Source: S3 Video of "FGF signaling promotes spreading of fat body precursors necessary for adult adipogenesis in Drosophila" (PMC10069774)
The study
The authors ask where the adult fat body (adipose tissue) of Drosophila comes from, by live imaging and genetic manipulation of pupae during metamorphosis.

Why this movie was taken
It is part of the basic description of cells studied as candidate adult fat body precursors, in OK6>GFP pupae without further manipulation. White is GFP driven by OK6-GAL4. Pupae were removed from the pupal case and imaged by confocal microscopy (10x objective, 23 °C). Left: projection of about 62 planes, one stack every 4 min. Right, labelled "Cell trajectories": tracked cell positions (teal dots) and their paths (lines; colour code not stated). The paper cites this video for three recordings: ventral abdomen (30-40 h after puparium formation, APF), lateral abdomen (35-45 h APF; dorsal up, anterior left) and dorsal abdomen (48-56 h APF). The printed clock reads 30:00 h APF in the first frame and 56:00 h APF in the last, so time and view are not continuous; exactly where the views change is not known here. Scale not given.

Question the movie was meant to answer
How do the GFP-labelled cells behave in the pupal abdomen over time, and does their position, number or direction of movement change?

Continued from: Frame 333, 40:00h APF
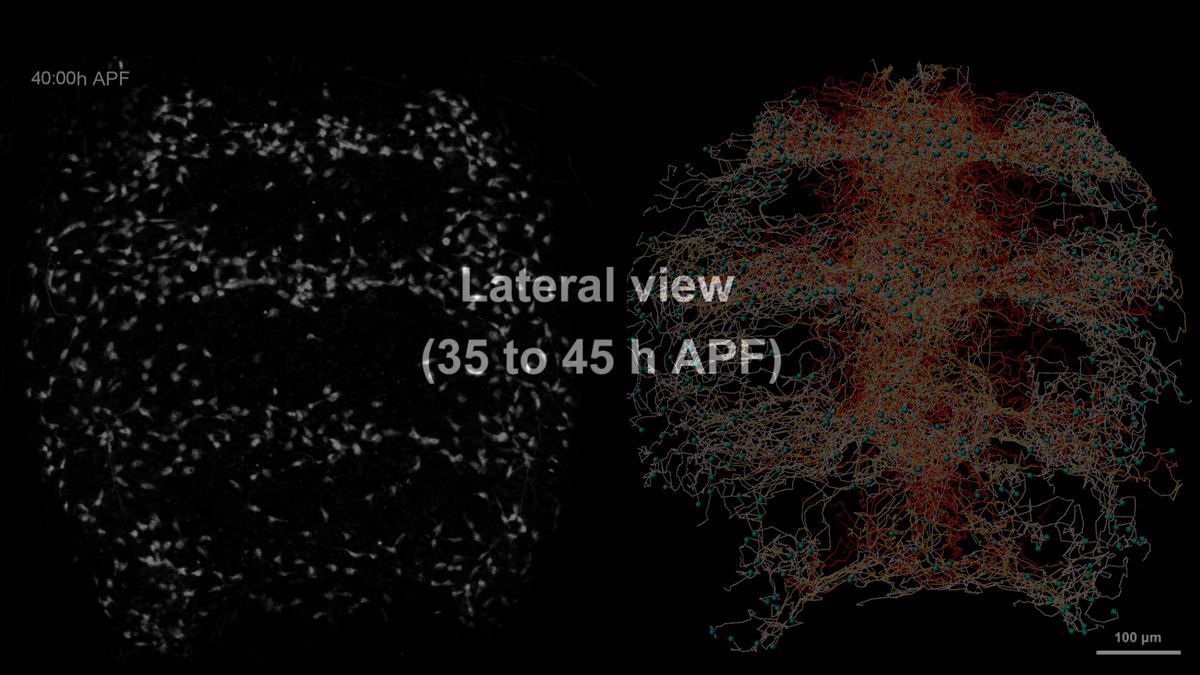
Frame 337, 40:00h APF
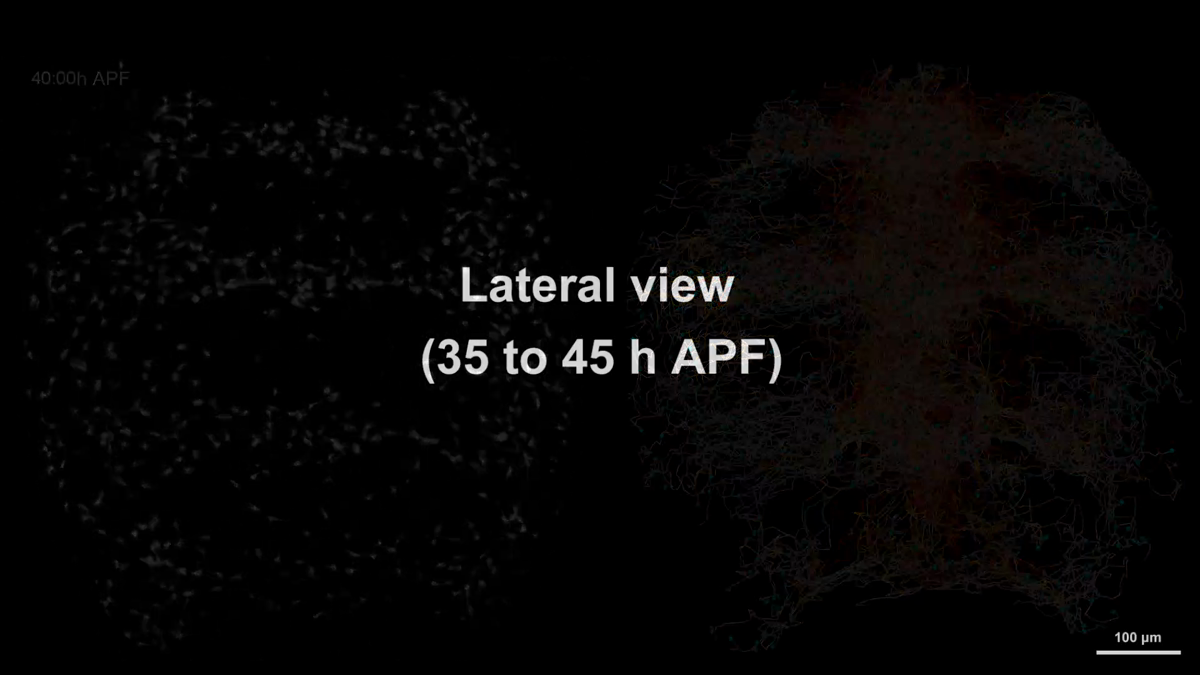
The precursors show no new behaviour: the ventral recording is still held at 40:00 and has almost faded out, with every cell and track keeping its position. The loss of signal is the transition between recordings, so it says nothing about cell survival, OK6-GAL4 activity or an end to migration.

The open question remains whether precursors pause on the flanks or carry on toward the dorsal side, and the lateral recording that follows is the test.

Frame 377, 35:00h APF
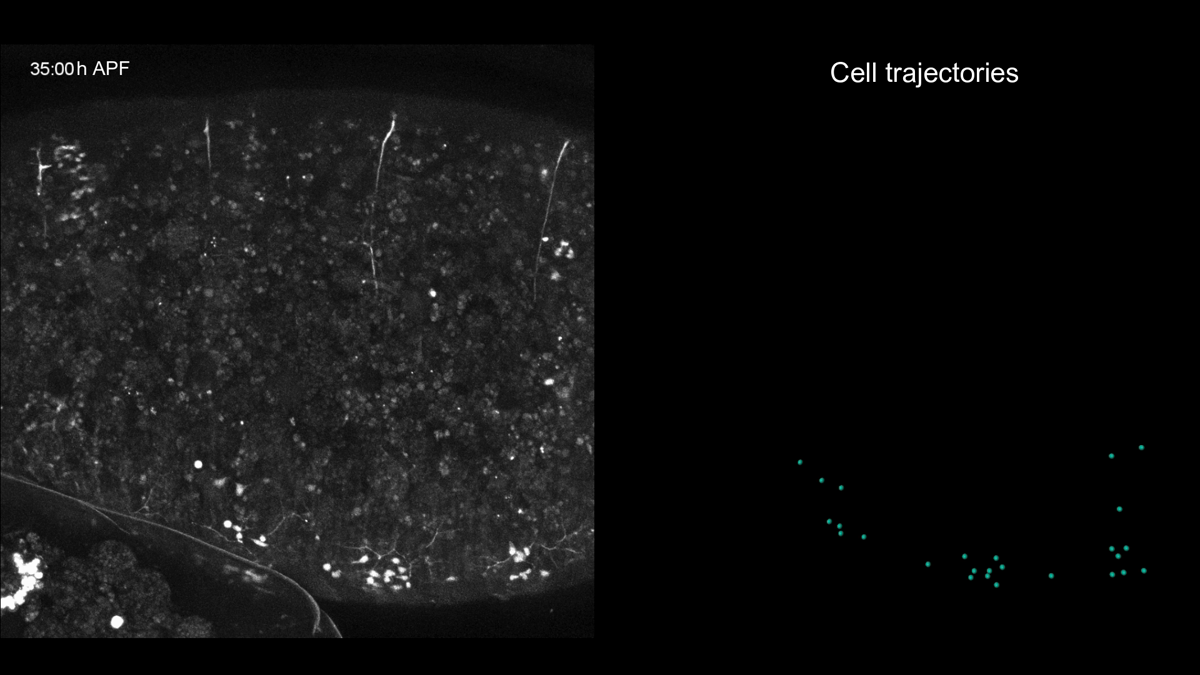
In this earlier, separate recording, the precursors are just arriving on the lower flank. At 35:00 only about 26 cells are tracked, mostly in three clusters along the ventral margin that probably match the segmental rows seen from below. A few lie further dorsally, and the dorsal flank holds almost no tracked cells. That starting pattern fits entry from the ventral side, but without paths yet, direction is still to be tested.

Thin branching processes lie beside the clusters, and regularly spaced fibres run near the dorsal side. These are probably motor axons, since OK6-GAL4 is active in motor neurons. Because they lie close to the clusters, nerves are plausible guides here, though proximity does not prove guidance.

The dim, rounded cells filling the flank are probably dissociated larval fat cells, seen by weak GFP or autofluorescence. Bright untracked dorsal cells remain unidentified, so GFP alone does not mark a precursor.

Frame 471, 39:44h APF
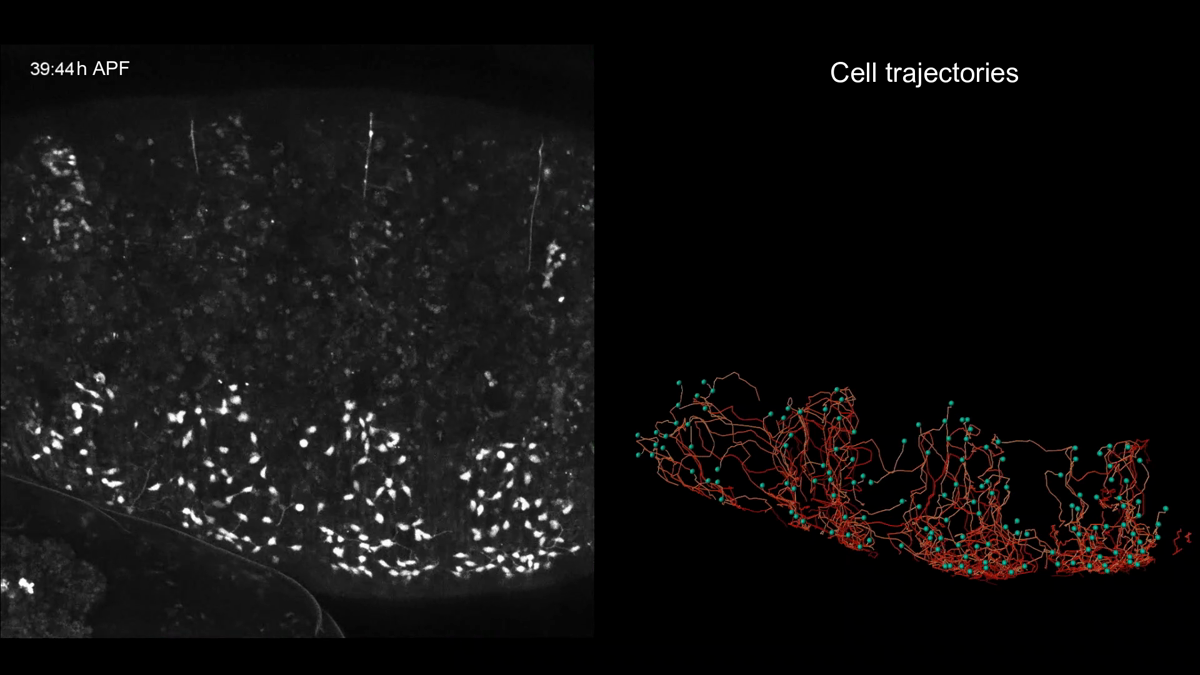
The precursors do not stop at the ventral edge: they climb dorsally onto the flank, entering from the ventral side as predicted. They rise as four segmentally spaced columns, the anterior ones first, while many cells still mill along the margin. Most of the advance comes before about 38:16. After that the anterior front hardly moves, with some tracks arching over and turning back, while the middle columns catch up to a similar height. The dorsal flank stays empty of tracked cells, so the front may have met a temporary limit or lost its directional cue.

The dorsal fibres and untracked dorsal clusters shift little, which argues against bulk tissue flow and favours crawling. The columns lie roughly in line with those fibres, consistent with nerve guidance but not proof of it. Recent tracks cross between columns, so lateral confinement is leaky.

Tracked cells rise more than fivefold. The margin stays crowded as cells leave, so inflow from the ventral side probably contributes, and division does: isolated cells in the climbing columns round up and stretch into two, one in the posterior column by about 38:00 and one in the third by about 39:24. They therefore proliferate while they migrate.

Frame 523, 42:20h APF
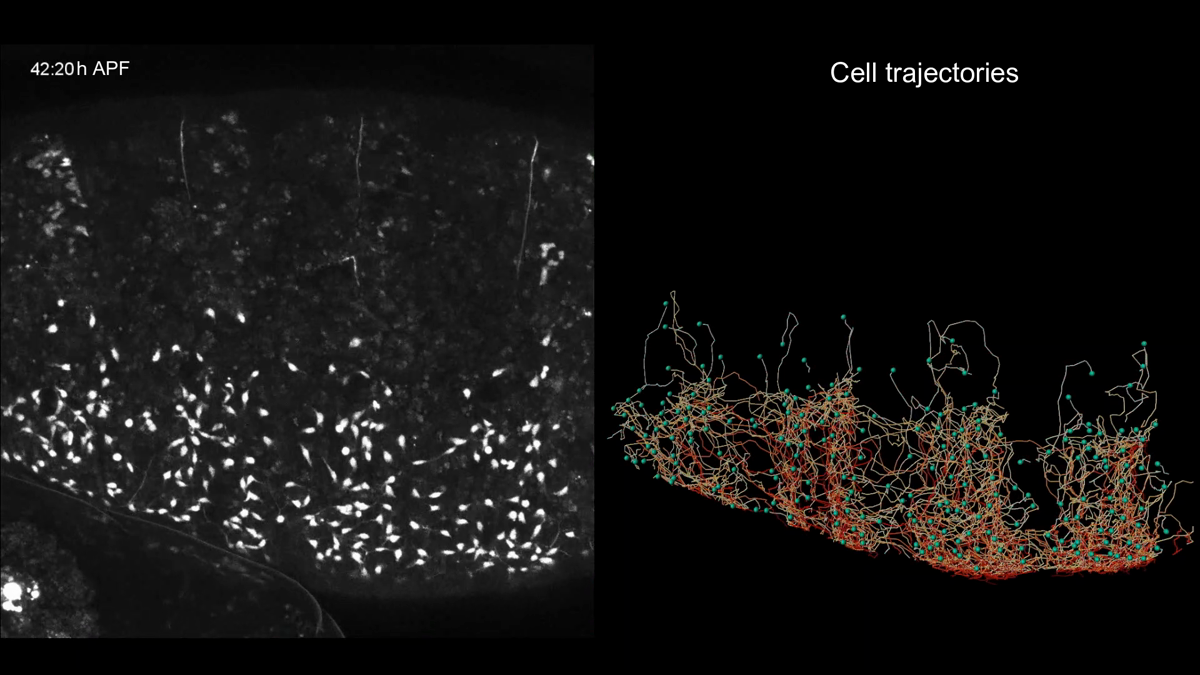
The precursors are switching from climbing in columns to filling the flank, though only in part. Cells cross into the spaces between the four columns, raising the area occupied there from about a fifth of the column level at 39:44 to between a quarter and two fifths by 42:20, but all three gaps are still visible. Meanwhile, the ventral margin loses its dense clumps. Spreading from crowded clusters fits mutual repulsion on contact, though it does not prove it, and the lasting gaps suggest that segmental guidance or poorer ground still holds cells in columns. The dorsal fibres keep their segmental spacing.

The main front hardly advances, but the limit is leaky: single cells break out dorsally from about 40:16, first from the anterior and third columns, then from all four. Several loop or turn back despite having few neighbours, suggesting exploration with weak directional cues beyond the front rather than repulsion alone.

Tracked cells increase by about half while the field fills. Division accounts for some of this: in several places a round cell stretches into two, for example at about 40:12, 41:40 and 42:00. Ventral inflow probably adds more.

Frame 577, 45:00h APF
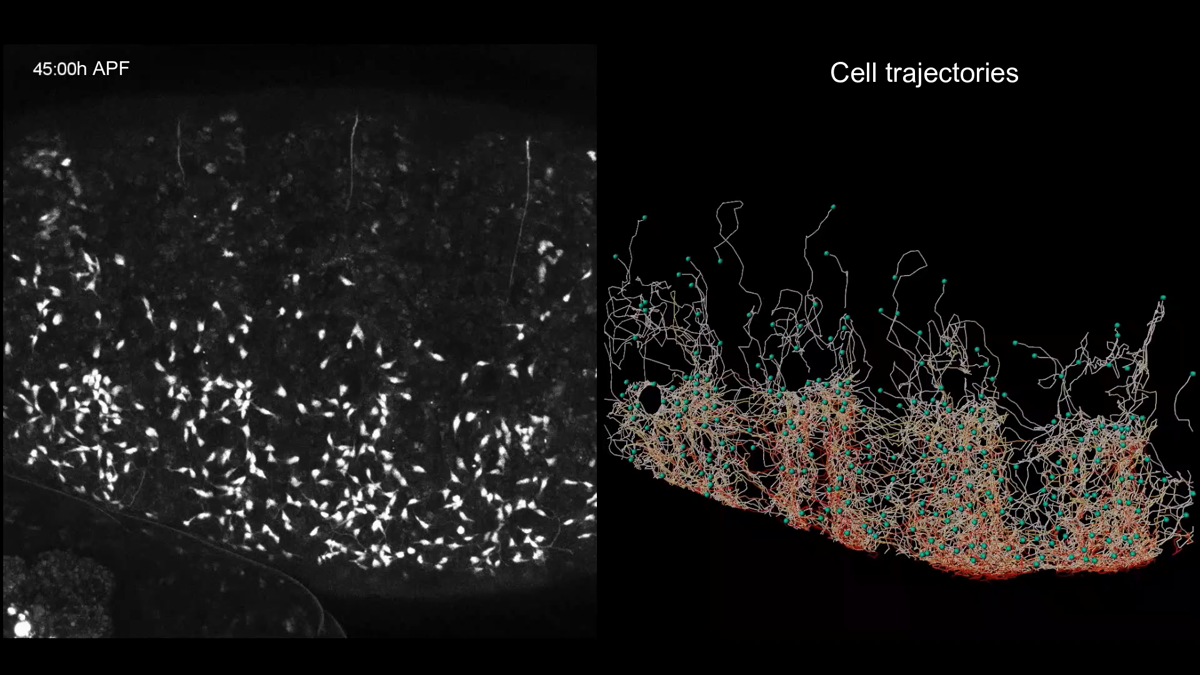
The precursors resume their climb, now as scattered individuals rather than columns. The few breakaway cells of 42:20 become a loose population above the whole front by 45:00, most numerous anteriorly, so the flank is not simply an endpoint. Progress remains exploratory: one anterior cell runs far ahead by 44:12, then turns back, while others continue upward. The dense field below does not empty, so inflow from the ventral side, division or both must be replacing cells.

The scattered leaders divide too. Above the anterior column, one of the cells that is round at 42:48 elongates and is two touching cells by 43:00, and a cluster of about six forms there by 43:16. Nearby cells join it, so division makes only part of the cluster, which then disperses again.

Cells curve around a round patch in the anterior column, which their tracks avoid; it is probably a spiracle or another local obstacle. Cell-poor gaps persist between the columns below, although single cells cross them.

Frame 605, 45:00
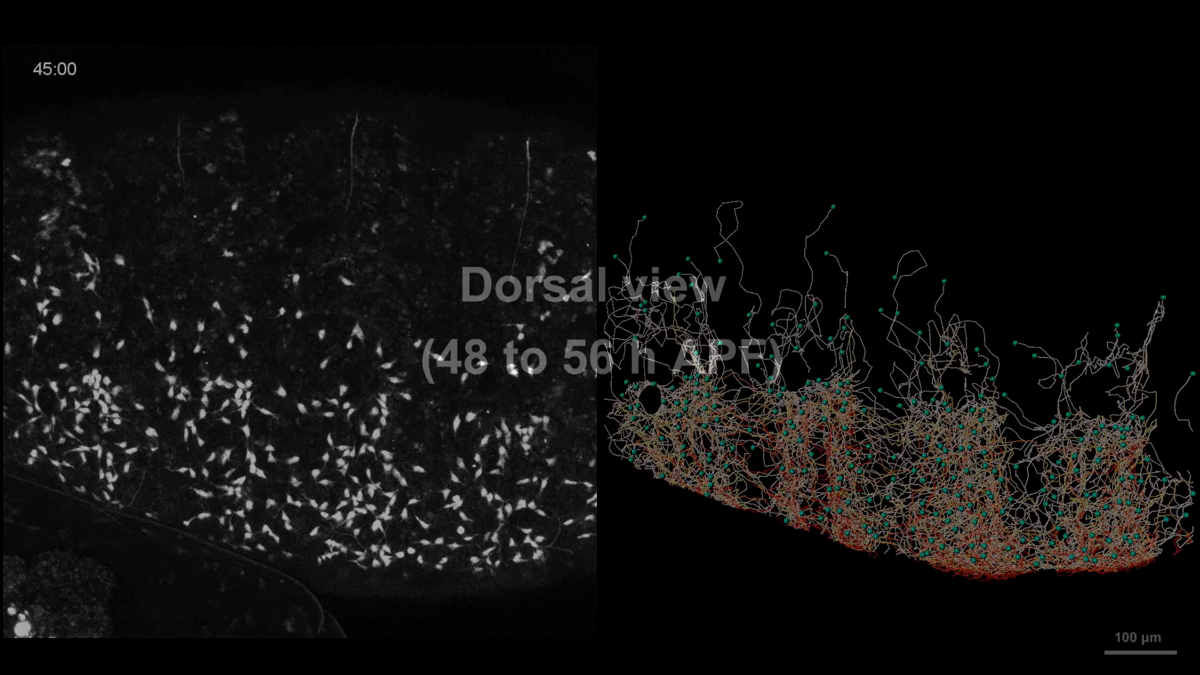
The precursors do nothing new here: the lateral recording is held at 45:00, with every cell and track in place, and the final dimming is the change to the next recording rather than loss of GFP.

The accumulated paths do bear on origin. Nearly all the tracks on the upper flank trace back into the dense field below, apart from one at the posterior edge that enters from outside the view, and none begins among the dorsal fibres. Tracked cells therefore reached the upper flank by migrating, not by switching on OK6-GAL4 there, although untracked GFP-positive dorsal clusters leave another source possible.

The dorsal recording, from 48 to 56 h APF, follows a three-hour unseen gap. If the climb continues, cells should enter from both flanks and fill in toward the dorsal midline; if they have a separate dorsal source, cells should appear at the midline without paths leading from the sides.

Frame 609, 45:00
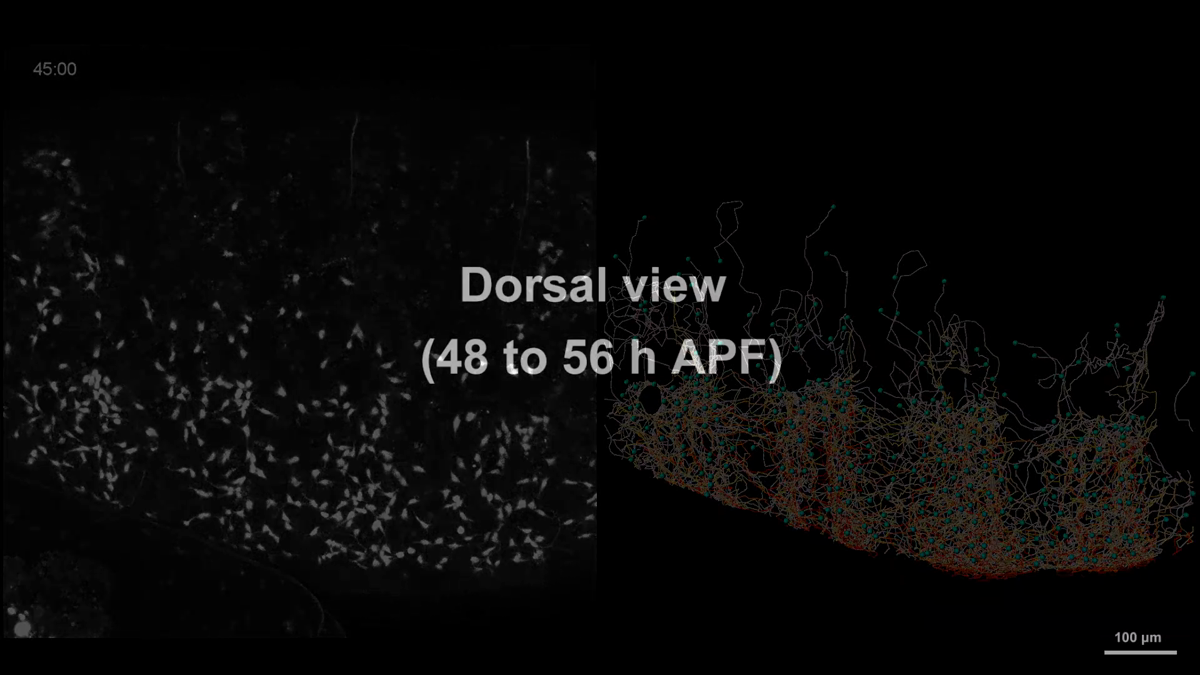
The precursors show no new behaviour: the lateral recording is still held at 45:00, and every cell and track keeps its place while the image fades toward the dorsal recording. The loss of signal therefore says nothing about cell survival, OK6-GAL4 activity or an end to the climb.

The held paths do add a little about timing. Track shading records when each stretch was travelled: stretches drawn early in this recording stay darkest and most saturated, and later ones are progressively paler. Early paths lie ventrally and in the column cores, while the latest reach highest, so the population as a whole moved from ventral to dorsal, as already seen cell by cell.

Whether these scattered leaders reach the dorsal midline is still open, and the three unseen hours before 48 h mean that cells already present dorsally at the start could not be assigned an origin.

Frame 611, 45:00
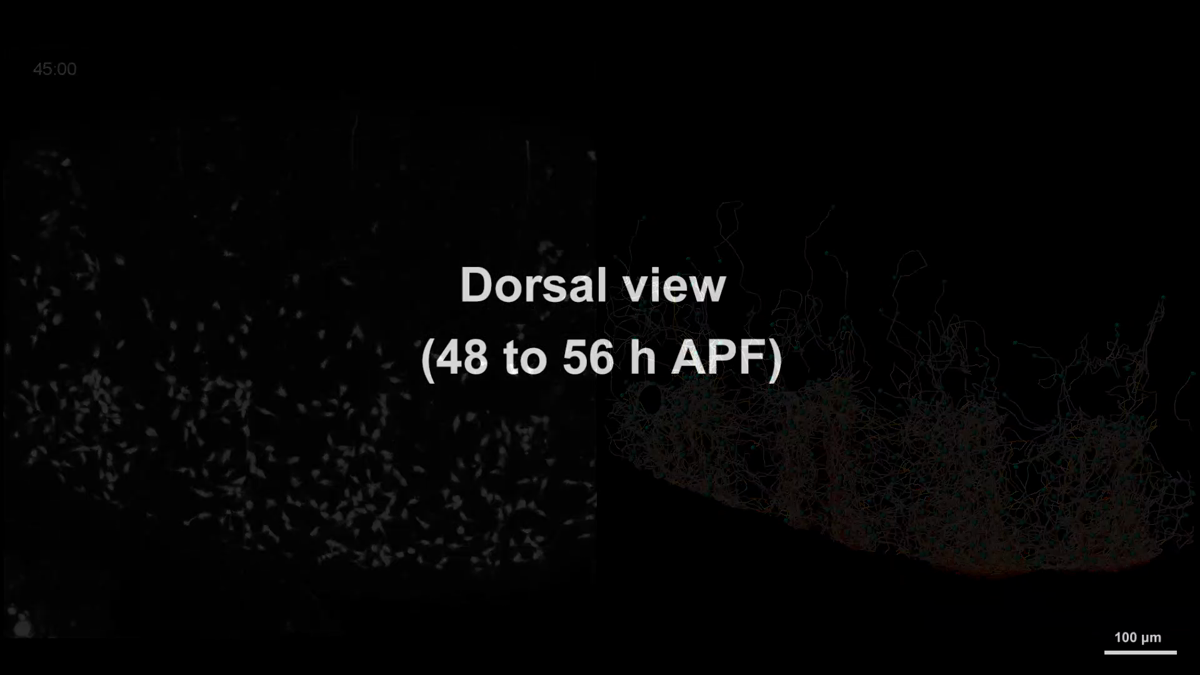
The precursors do nothing new here: the lateral recording is still held at 45:00 and has almost faded out, with every cell and track in place. The loss of GFP is the transition, not cell death or reduced OK6-GAL4 activity.

The scale given for the lateral recording lets the held paths be put into rough numbers. The furthest leaders lie about 200 µm dorsal to the dense front. The highest, from the second column, left the front at about 41 h and so made about 200 µm in four hours, a net advance of roughly 0.8 to 0.9 µm per minute; over its last two hours it managed about 1.2 µm per minute. Looping paths make the true crawling speed higher, plausible for migrating cells.

At that pace, leaders could move a further 150 µm or more during the unseen three hours if they kept heading dorsally, though many turn back. Cells already high on the dorsal flanks at 48 h would therefore not by themselves imply a dorsal source.

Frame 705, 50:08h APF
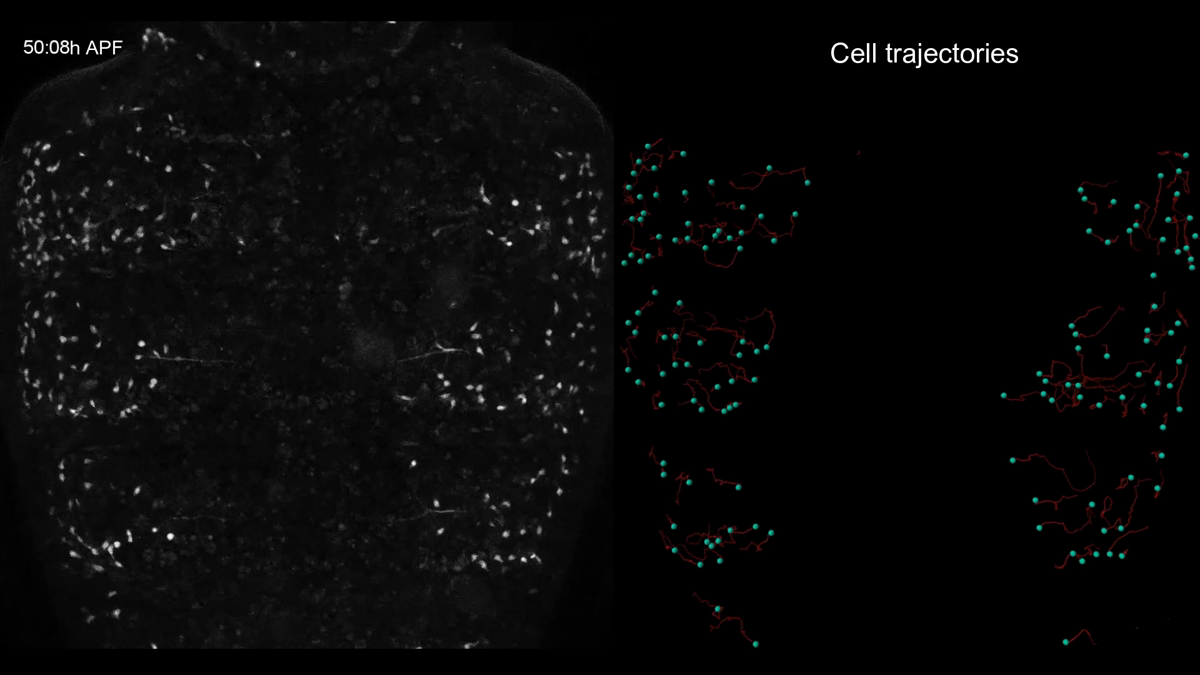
The precursors occupy both dorsal flanks and probe toward a dorsal midline that no tracked cell has reached. This supports bilateral entry over a midline source, though cells present at 48:12 have unseen origins and faint untracked midline spots remain unidentified. From 48:12 to 50:08, leaders in the anterior group on one side and the second group on the other press inward. Other fronts gain less, and many cells wander or loop, so the net advance is slow and asymmetric.

Segmental order is clear again: cells form groups with sparse gaps, several with a crowded posterior row like the sharp-edged ventral row. The most advanced row in the second group lies posterior to the nearby transverse fibre, probably a nerve, so that fibre is not its direct track; a segment-border cue fits better.

Tracked cells about double, but many GFP cells were initially untracked, so track counts alone cannot measure growth. Division is visible directly, however: in the second group on the left-hand flank, one round cell becomes two by about 48:48 and another by about 49:40.

